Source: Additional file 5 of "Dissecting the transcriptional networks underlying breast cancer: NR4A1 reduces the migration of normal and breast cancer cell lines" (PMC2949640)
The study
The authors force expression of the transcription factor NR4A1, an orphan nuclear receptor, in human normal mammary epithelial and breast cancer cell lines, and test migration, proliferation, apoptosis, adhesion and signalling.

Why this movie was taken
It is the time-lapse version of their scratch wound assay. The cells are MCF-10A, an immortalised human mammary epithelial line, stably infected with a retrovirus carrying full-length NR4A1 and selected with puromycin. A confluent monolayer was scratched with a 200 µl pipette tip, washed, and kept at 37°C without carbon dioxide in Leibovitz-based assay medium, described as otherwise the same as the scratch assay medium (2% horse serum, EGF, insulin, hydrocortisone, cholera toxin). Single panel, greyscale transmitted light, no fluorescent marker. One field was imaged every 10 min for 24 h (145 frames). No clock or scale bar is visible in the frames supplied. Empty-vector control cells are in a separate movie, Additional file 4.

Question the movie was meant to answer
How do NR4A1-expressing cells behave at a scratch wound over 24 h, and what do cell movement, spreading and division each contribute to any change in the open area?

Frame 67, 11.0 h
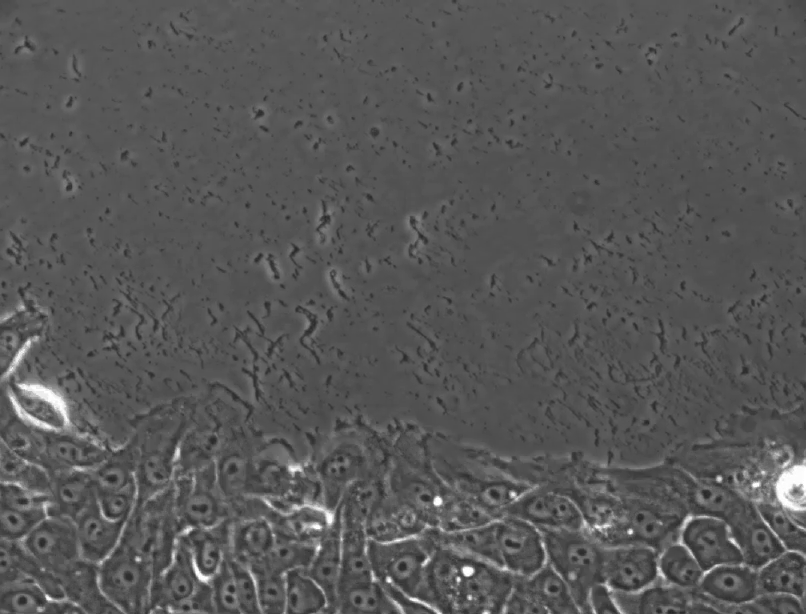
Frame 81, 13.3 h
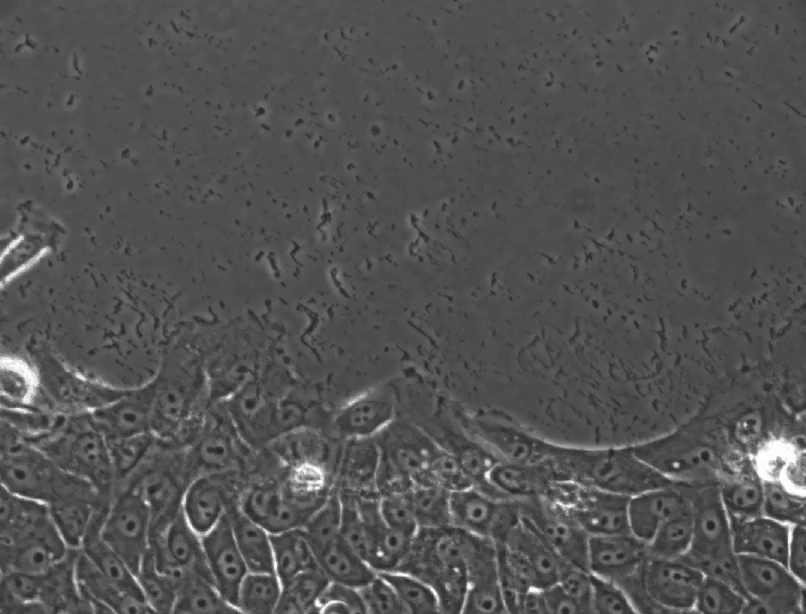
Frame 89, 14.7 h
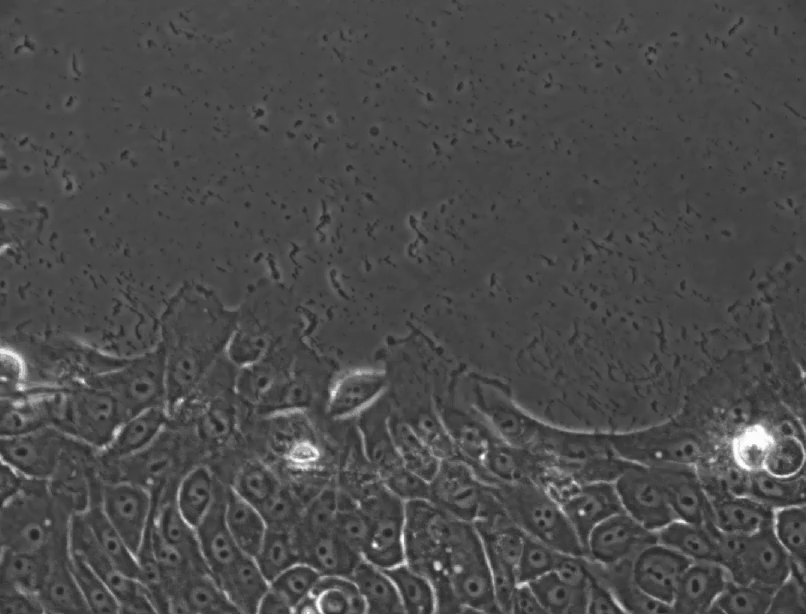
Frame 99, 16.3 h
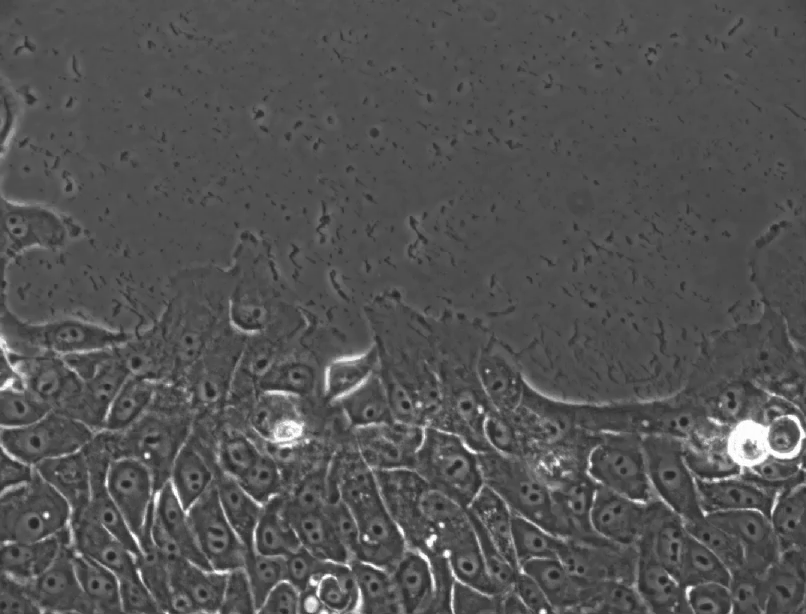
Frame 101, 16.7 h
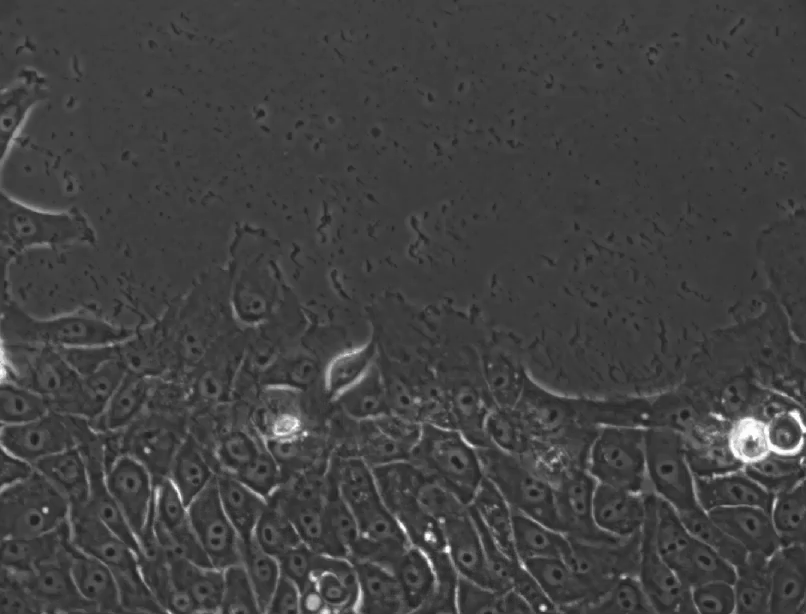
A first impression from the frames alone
The long-lived taut arc may be the free edge of only one or two very wide cells rather than a multicellular cable. Frames show: the arc spans several nuclear diameters, yet I resolve almost no cell borders meeting it between its two ends. Behind it lies a thin strip with few nuclei and, at about 16.3-16.7 h, a straight rear border running parallel to the arc. One bright granule in that strip stays just behind the margin from before the arc forms until 24 h, so the same cell probably holds this edge throughout. Established: single cells spanning two adhesion points form concave actomyosin arcs, as multicellular cables do, but the mechanics differ. Inference: one stretched cell could set the pace of this whole sector. The notes treat the arc as a shared cable and do not test this.

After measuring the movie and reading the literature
Two stretched cells may share one wound-edge arc
In one smooth, inward-curving stretch of wound edge that lasts about 13 hours, only two (perhaps three) wide cells can be seen behind the edge, and the cell that later lies behind most of it arrived from the right end instead of being there from the start.

What cannot be settled comes first. There is no membrane, junction or actin label, so borders ending at the free edge, overlapping lamellae and cable tension are untested. Everything below concerns one arc.

The first reader proposed that the long smooth hollow in this wound edge is the free edge of one or two wide cells, held throughout by the cell carrying a bright granule. The arc is real, from about 11 to 24 h, and few borders are seen behind it. But the same-cell claim fails. The granule stays with one nucleus, cell G, yet at frame 66 G lies beyond the arc's right end and 42 px from the margin; another cell, A, backs the arc. A border between A and G then moves left behind the arc. It is strong at frames 72-87, from x 658 to 615, and weak before and after. The arc's lowest point and the substrate stay put meanwhile. The border then flattens into the straight line parallel to the arc that the reader saw. Later, G lies behind most of the arc; my share estimates are inferences.

Three results weaken this reading. Automatic feature counts in the strip are lower than deeper in the sheet but no different from bare, debris-covered substrate, so they cannot count cells. Tissue deeper in the sheet also flows left at about 1.5 px per frame, over half the border's 2.7, so G may largely have been carried in. And the control arc showed no such moving border by eye.

Pace-setting by one cell is not supported. The arc rose fastest while G arrived or had just arrived and slowed to about 3 px/h after frame 102. A neighbouring sector slowed and another stalled, while the far left went on.

The empty-vector movie contains a similar smooth concave edge with few visible borders and a lone bridging cell with concave flanks, by eye. The form is therefore not evidence of an NR4A1 effect.

The paper's passages and Figures 3, 4 and 6 report slower closure, other lines and ERK signalling, not this. The nearest work opened treats concave edges and actin cables, including simulated single-cell edges, curvature-guided closure and intercalation near wounds. What may be new is narrow: a smooth arc persisting while its main backing cell changes. Mosaic membrane and cadherin labels in several arcs would decide it.

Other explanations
(1) Multicellular edge with more borders hidden by halo or overlap: about 25%. For: border counts in the strip equal background, no junction label. Against: the A/G border was plainly visible at the same depth at frames 72-87, and no third nucleus was seen directly behind the central arc. (2) Exactly one cell throughout: about 3%; against it, G starts outside the arc and a clear A/G border lies behind the arc. (3) G passes under or over A rather than replacing it at the edge: about 25%, overlapping with the main reading; not separable in phase contrast. (4) Passive carriage: leftward tissue flow brings G behind a stationary arc; about 55% as the main cause of the border motion. For: flow -1.5 px/frame. Against: border and granule run about 1 px/frame faster. (5) Stage drift or repeated frames: below 2% (0.4 px x-drift over frames 68-92; minimum frame difference 2.16). (6) NR4A1-specific: not supported, since a similar edge occurs in the control.

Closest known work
Nearest opened: PMC10482382 (passages): MDCK images and phase-field theory of actin cables at concave fronts, with simulations of single-cell as well as multicellular curved edges. Same: concave edge, one-versus-many-cell question. Differs: short-time activation, subsequent migration and shape change not modelled. PMC4510701 (passages): edge curvature governs crawling and purse string in MDCK gaps; differs in designed gaps and supracellular cable. PMC12527913 (passages): same curvature rule, ER focus. PMC4309897 (passages): supracellular cables over non-adherent gaps; different substrate. PMC3994776 (passages): junction shrinkage and intercalation near fly embryo wounds, new junctions parallel to the wound; in vivo, small wounds. PMC8887740 (abstract opening only): junction-slippage model. Left as possibly new: one arc keeping its smooth shape while a border moves along behind it.

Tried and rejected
Border counting as a cell count: rejected, because the same detector gives 1.9-3.5 peaks on bare substrate, as many as in the strip (that run did not exclude the granule). Automatic tracking of A's nucleus: the first tracker slid to the dark rim; forward template tracking stuck near fixed debris after about frame 82; backward tracking from frame 97 was used. Active sliding of G: weakened by leftward flow of deeper tissue. G's arrival setting arc speed: rejected, since neighbouring sectors slowed too. Arc ends hit window limits, so no exact length. Texture-based front position is noisy before frame 72. No scale calibration; distances stay in pixels.

